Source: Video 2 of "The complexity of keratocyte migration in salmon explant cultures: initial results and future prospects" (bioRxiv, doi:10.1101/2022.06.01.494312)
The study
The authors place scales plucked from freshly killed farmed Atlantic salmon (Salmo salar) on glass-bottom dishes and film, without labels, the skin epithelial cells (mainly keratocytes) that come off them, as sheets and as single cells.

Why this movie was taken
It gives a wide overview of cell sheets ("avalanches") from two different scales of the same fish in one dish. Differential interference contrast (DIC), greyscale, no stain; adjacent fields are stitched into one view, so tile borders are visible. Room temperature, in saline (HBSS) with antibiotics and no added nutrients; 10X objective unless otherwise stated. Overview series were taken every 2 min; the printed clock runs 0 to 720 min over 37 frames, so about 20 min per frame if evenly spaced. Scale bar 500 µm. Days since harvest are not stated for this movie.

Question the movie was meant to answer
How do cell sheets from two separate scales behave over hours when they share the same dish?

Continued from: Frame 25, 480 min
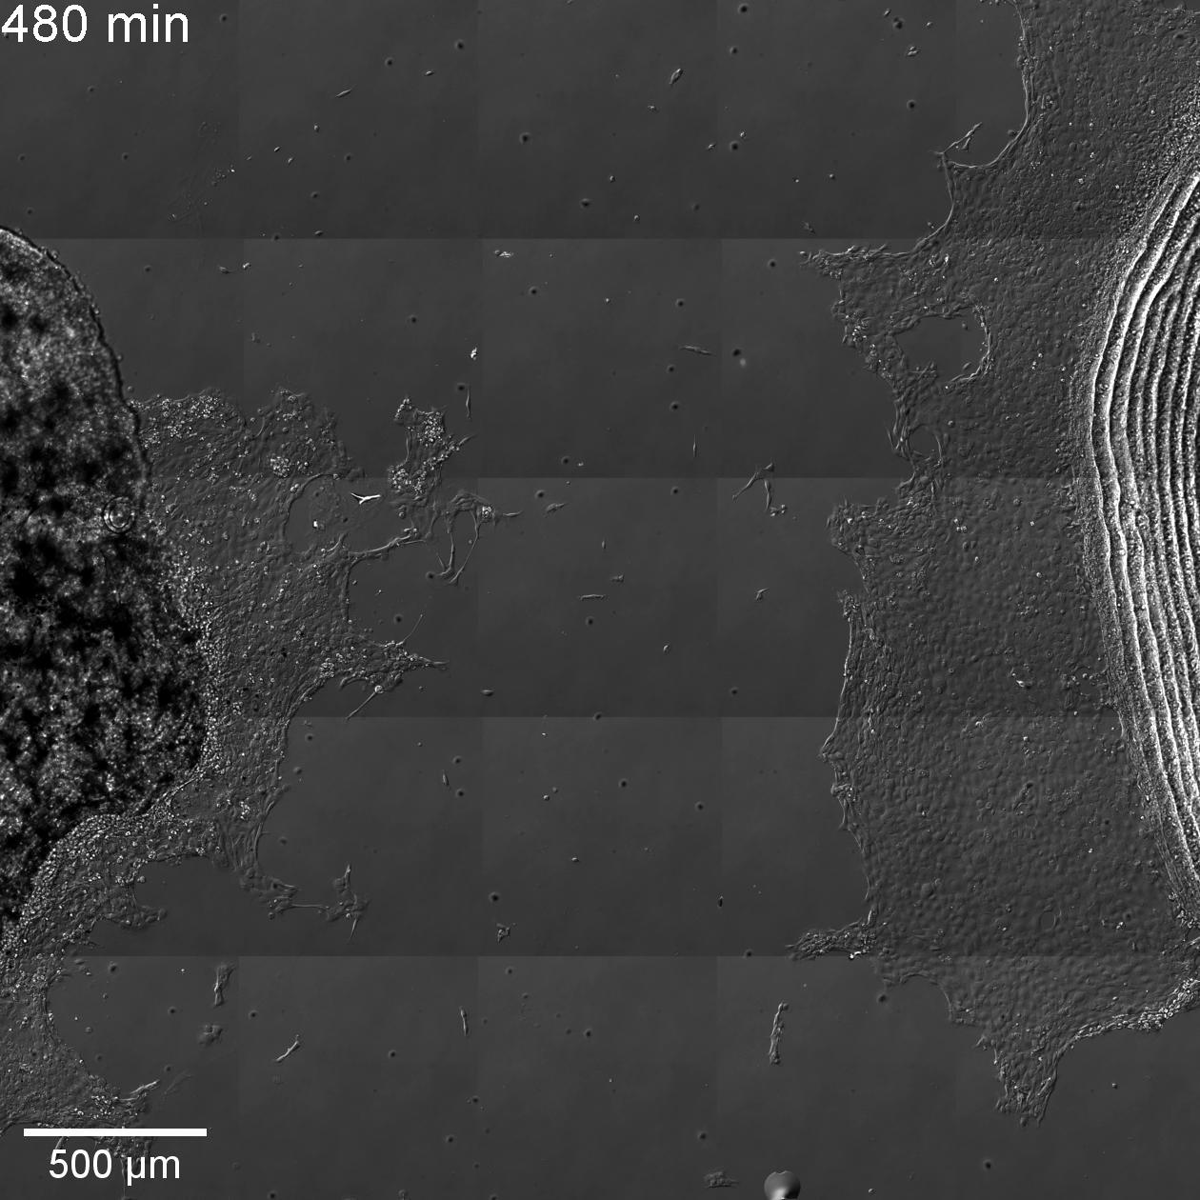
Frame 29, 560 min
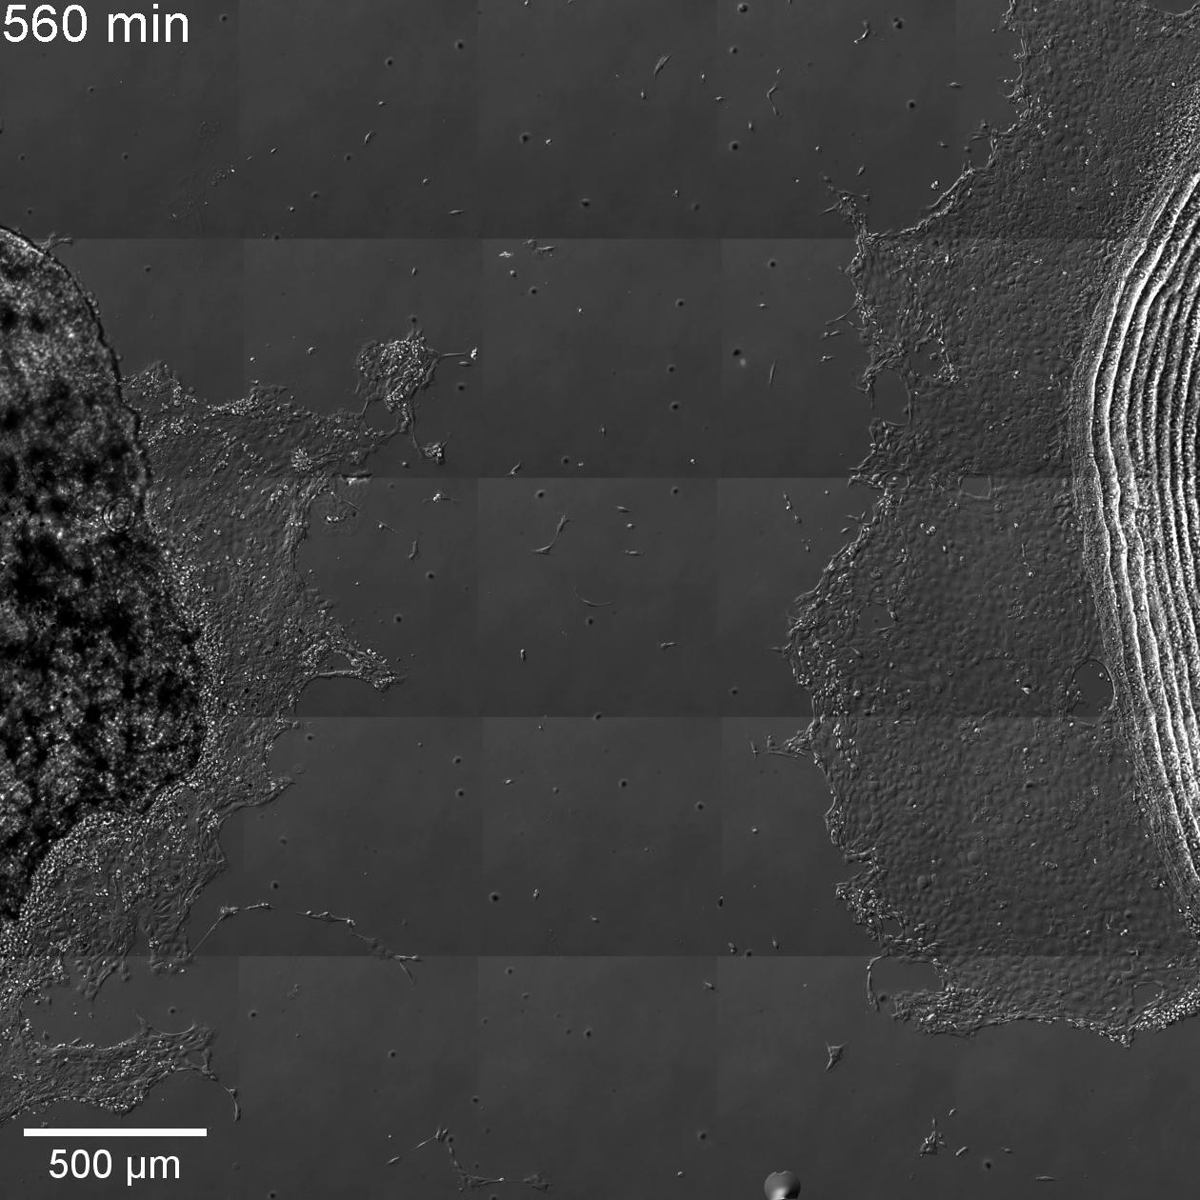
The circuli-bearing sheet returns to cohesive advance as its cells fill concave stretches of margin, but gaps open again just behind its edge. The middle front recovers about 150 µm of its lost ground and the deep upper bay fills. The long-lived upper gap shrinks to about 100 µm by 540 min and to a small remnant by 560 min, while a new gap opens beside it, held shut from open glass by thin strands. Another gap, about 100 µm across, opens behind the advancing front. The lower tongue swings sideways and shortens by roughly 200 µm, while cells bridge the notch beside it, enclosing a small gap, and a rim opening of about 100 µm reappears. Small rounded, high-contrast cells now form a band along the margin, perhaps contracted, stressed or piled-up cells.

The pigmented scale's epidermis consolidates near its rim but gives up its outer cords. The free cluster contacts the cords, then joins the wedge by a broad cell bridge at 520 min. The cluster keeps moving away, thinning this bridge to strands as it rounds up, so traction again strains the new junctions. The branching cords are gone by 560 min, and the wedge's hooked lower limb is reduced to a long, thin chain. The nearest fronts are now about 1 mm apart.

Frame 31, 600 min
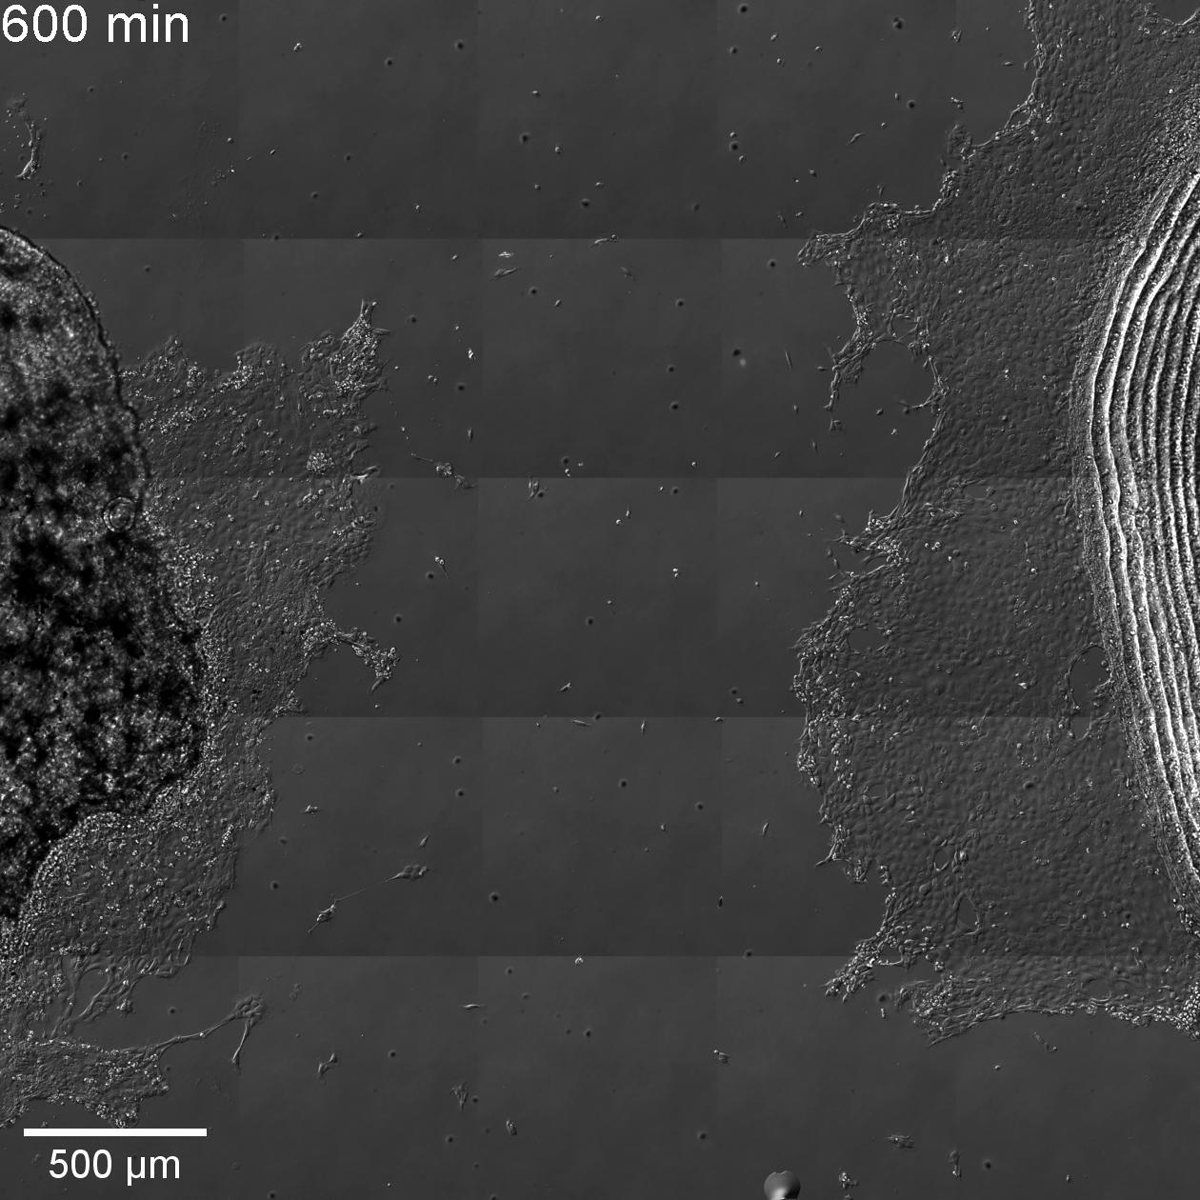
The pigmented scale's epidermis recaptures its wandering cluster and advances as a smoother, more cohesive front. The cluster stretches back along its bridge by 580 min and is built into the wedge's outer corner by 600 min, so the strained link held. Pavement fills the concave margin below it by about 200 µm (roughly 5 µm/min), faster in the second half, while the narrower bay nearer the lower sheet also fills. Cells probably regain traction collectively once neighbours flank them. Weaker links fail instead: the hooked lower chain detaches, leaving two small clusters joined by a thin thread, and a small patch breaks from the wedge.

The circuli-bearing sheet loses some of its repair. By 580 min its upper margin tears into a rounded bay roughly 180 µm deep, apparently where the small gap near the edge breaks through, leaving a hooked limb. The bridge around the lower gap also parts, while the rim opening narrows irregularly as cells enter. The middle front holds, leaving the sheets about 1.1 mm apart.

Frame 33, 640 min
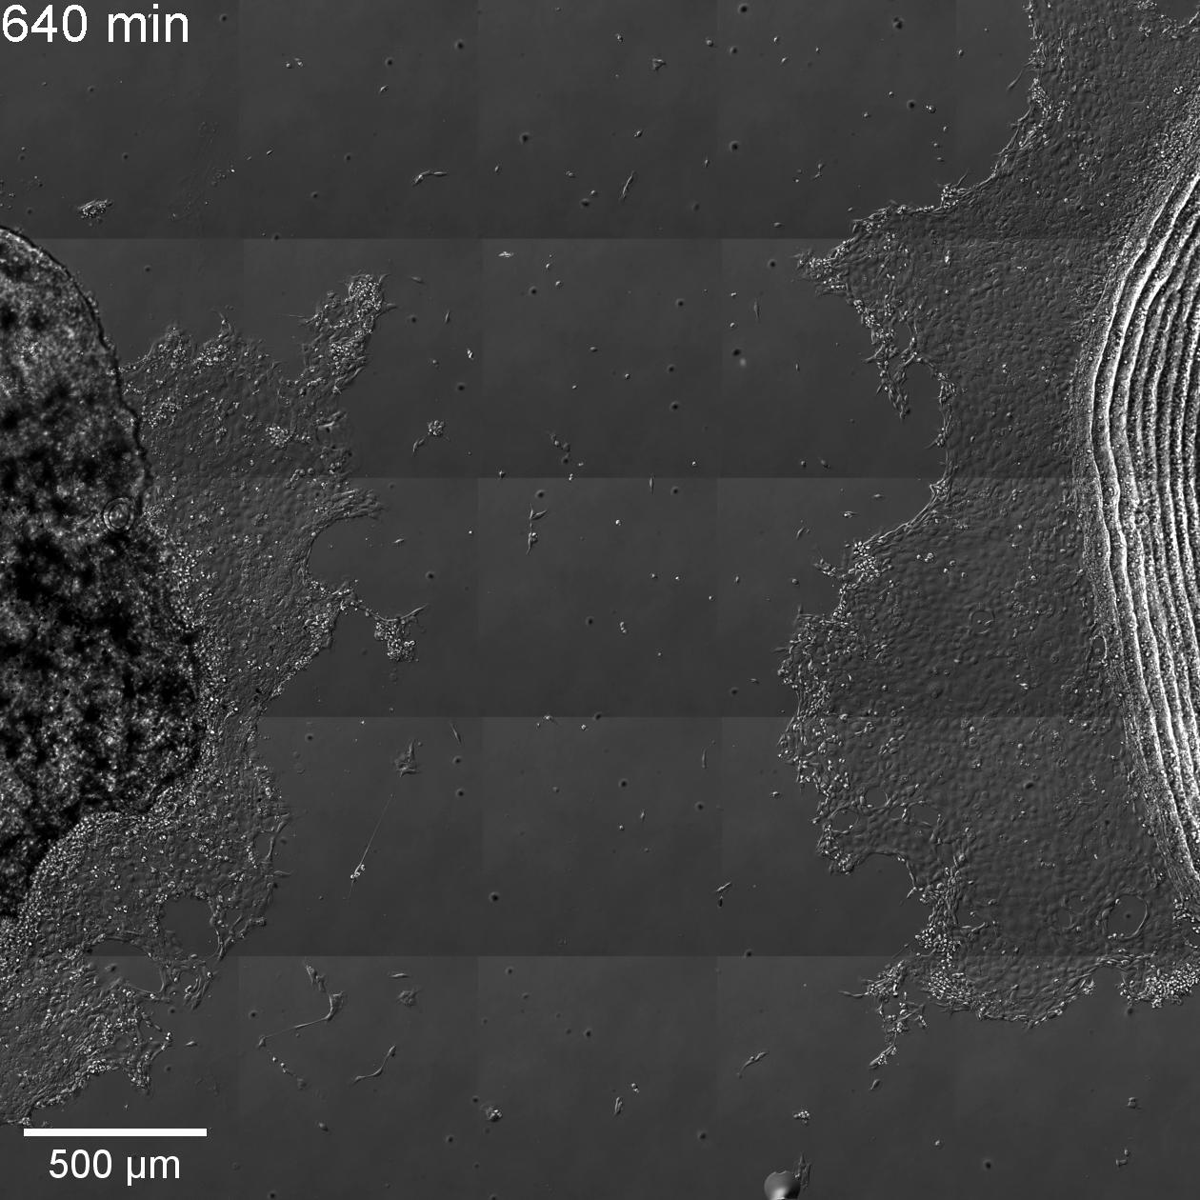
The two sheets go on mending and tearing at once, with no sustained invasion. On the circuli-bearing scale, the middle front gains about 50 µm, the gap just behind it seals, the rim opening shrinks to a slit, and cells rejoin the lower spur to the tongue by 620 min. The hooked limb folds back toward the pavement, narrowing the upper bay, but the margin just below withdraws about 100 µm. A round gap of about 115 µm opens near the lower rim by 640 min, and a ring of stretched cells encloses a first opening of about 60 µm deep in the pavement, so tension probably finds other weak junctions. Rounded, high-contrast cells are more crowded along the margin.

The pigmented scale's wedge loses its smooth front: mostly after 620 min, a rounded bay about 165 µm deep cuts in and the recaptured cluster is drawn out again on a narrowing arm. Its lower sheet bulges out by up to 130 µm while two gaps open behind, and its long strand breaks free. The detached pair travels while still tethered: the leader covers roughly 300 µm and the follower less, stretching their thread. The fronts lie about 1 mm apart.

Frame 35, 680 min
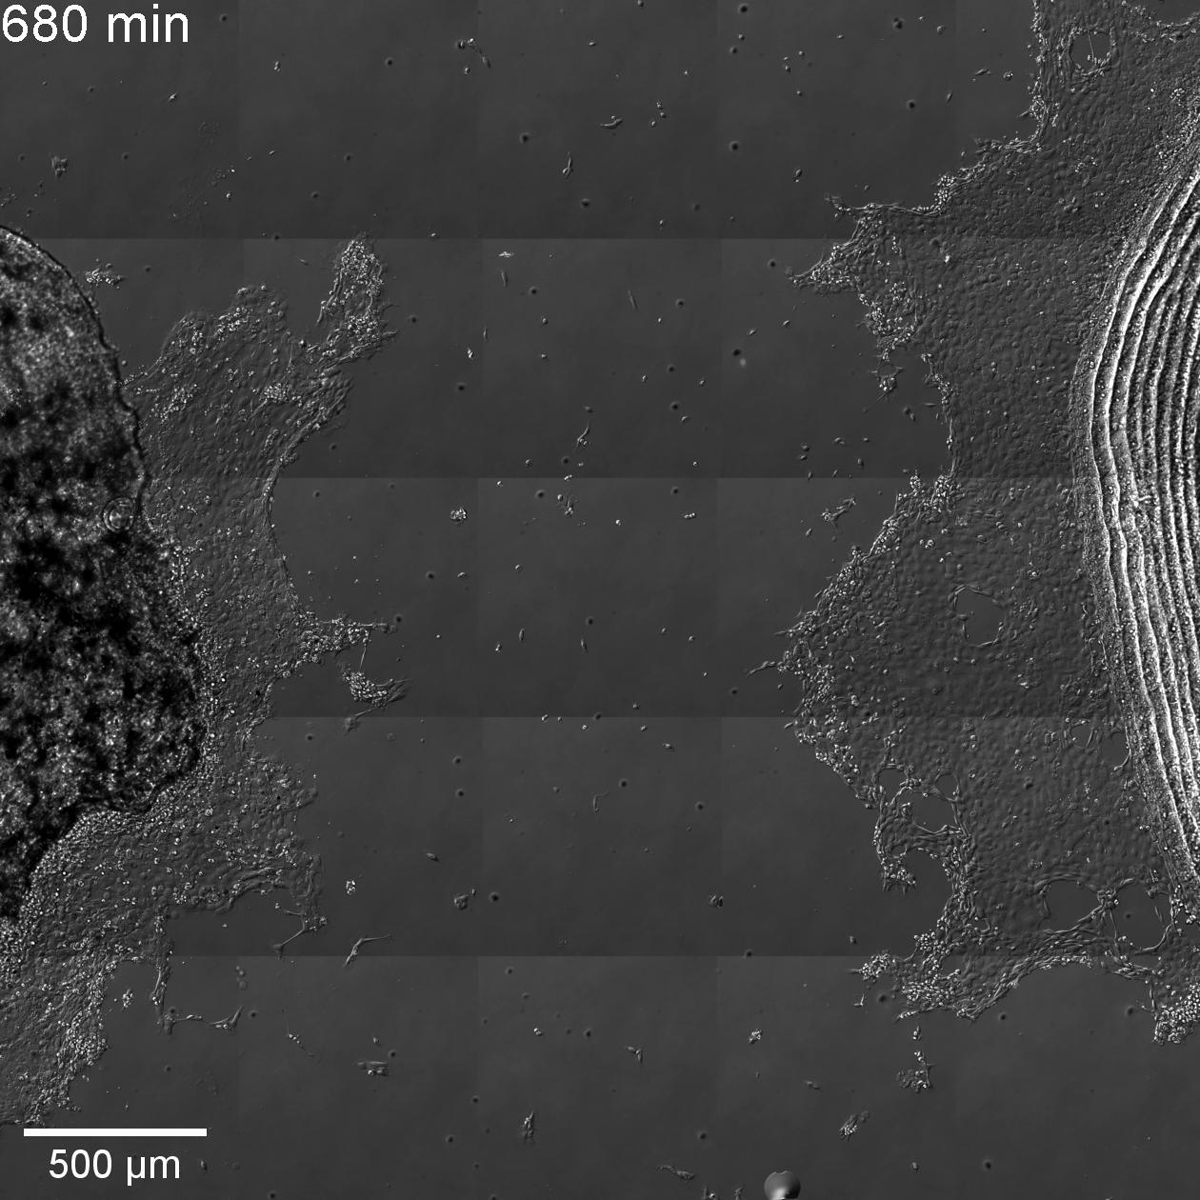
Both sheets are now failing from within more than retreating at their fronts, which stay about 1 mm apart. On the circuli-bearing scale, the small opening in the middle of the pavement, far from any free edge, grows instead of sealing: from about 60 µm at 640 min to about 100 µm at 660 and 150 µm at 680. A gap opens in the upper sheet, others enlarge behind the front's lower flank, and another opens beside the existing lower rim gap, leaving a branched cord between them. Elongated cells line these rims, consistent with cells being drawn out along lines of tension. The lower margin also recoils about 150 µm into an arc, mainly after 660 min, and the lower spur sheds a cluster.

On the pigmented scale, the bay in the wedge deepens by about 115 µm, its rim smooth and probably under actomyosin tension, while pavement fills the upper notch. The wedge's lower cluster now hangs by a thread. The two gaps in the lower sheet merge and break through the margin, leaving ragged strands, though cells just above still advance about 100 µm. The detached pair's tether is no longer visible.

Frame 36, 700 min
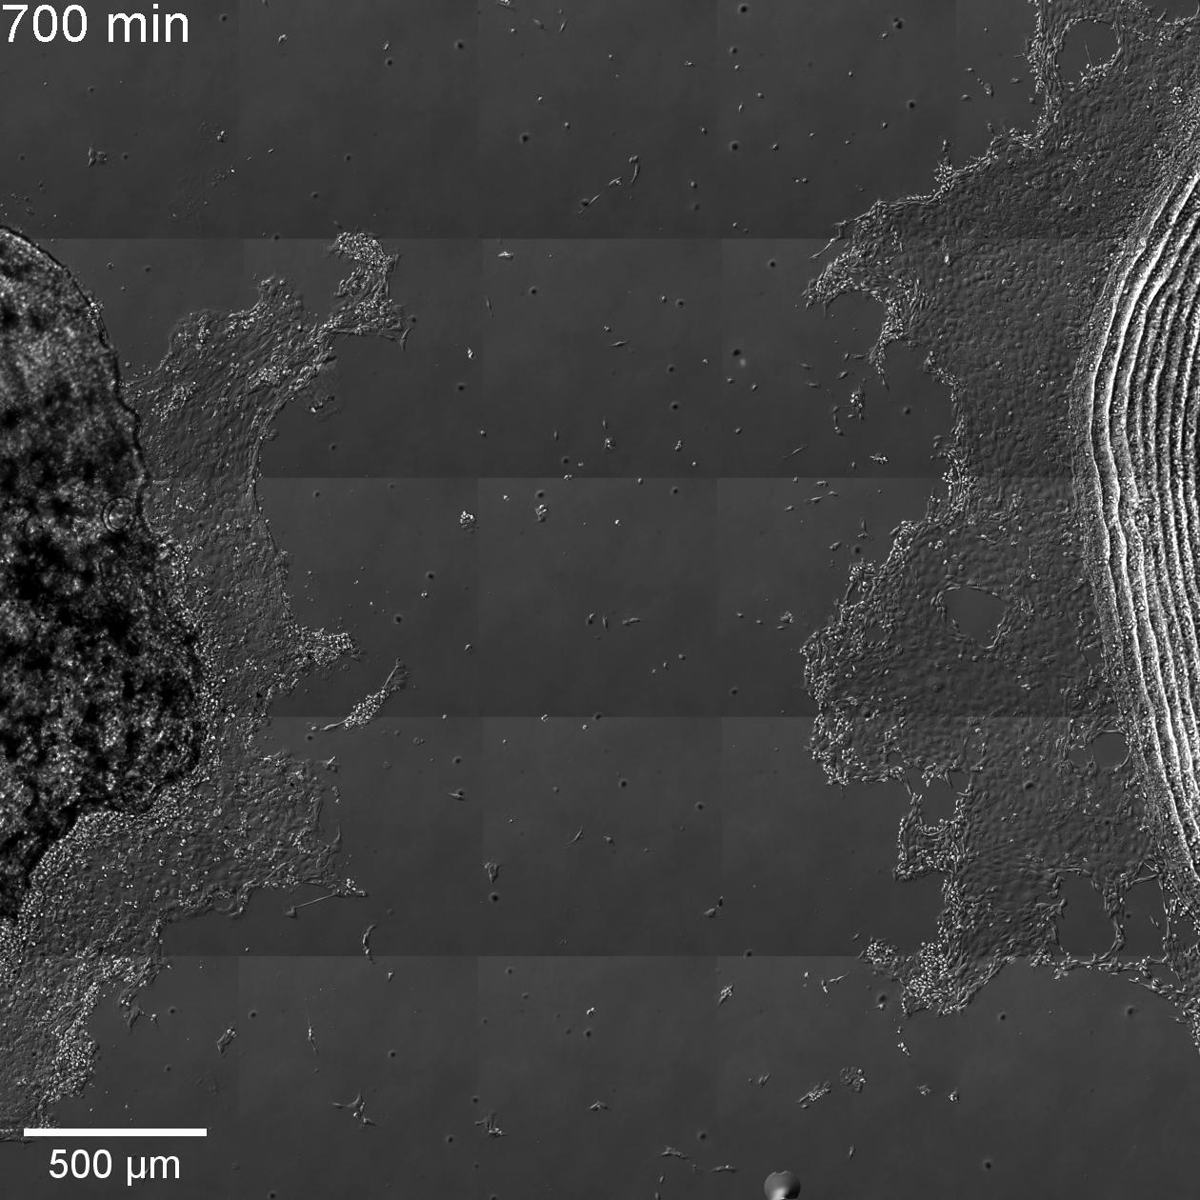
The circuli-bearing sheet keeps failing from within because its internal gaps enlarge instead of sealing. The mid-pavement gap widens to about 165 µm, the upper one to roughly 170 µm, and the slit beside the scale reopens to about 100 µm. The two lower gaps stretch until a thin cord separates them and another thin band of elongated cells closes them off from open glass. Pavement around the gaps remains flat and continuous, which favours cells being pulled apart over local death, though cell loss is not excluded. The front loses its fine projections and draws back about 50 µm, yet its lower flank bulges outward and becomes blunt; the wall of the neighbouring gap there is reduced to a strand.

On the pigmented scale, the wedge's bay spreads upward by up to 150 µm, undercutting the recaptured cluster's arm. The lower cluster has lost its thread and elongates, probably now migrating freely. The lower sheet recovers, gathering its ragged strands into a fuller margin. The fronts are about 1.1 mm apart.

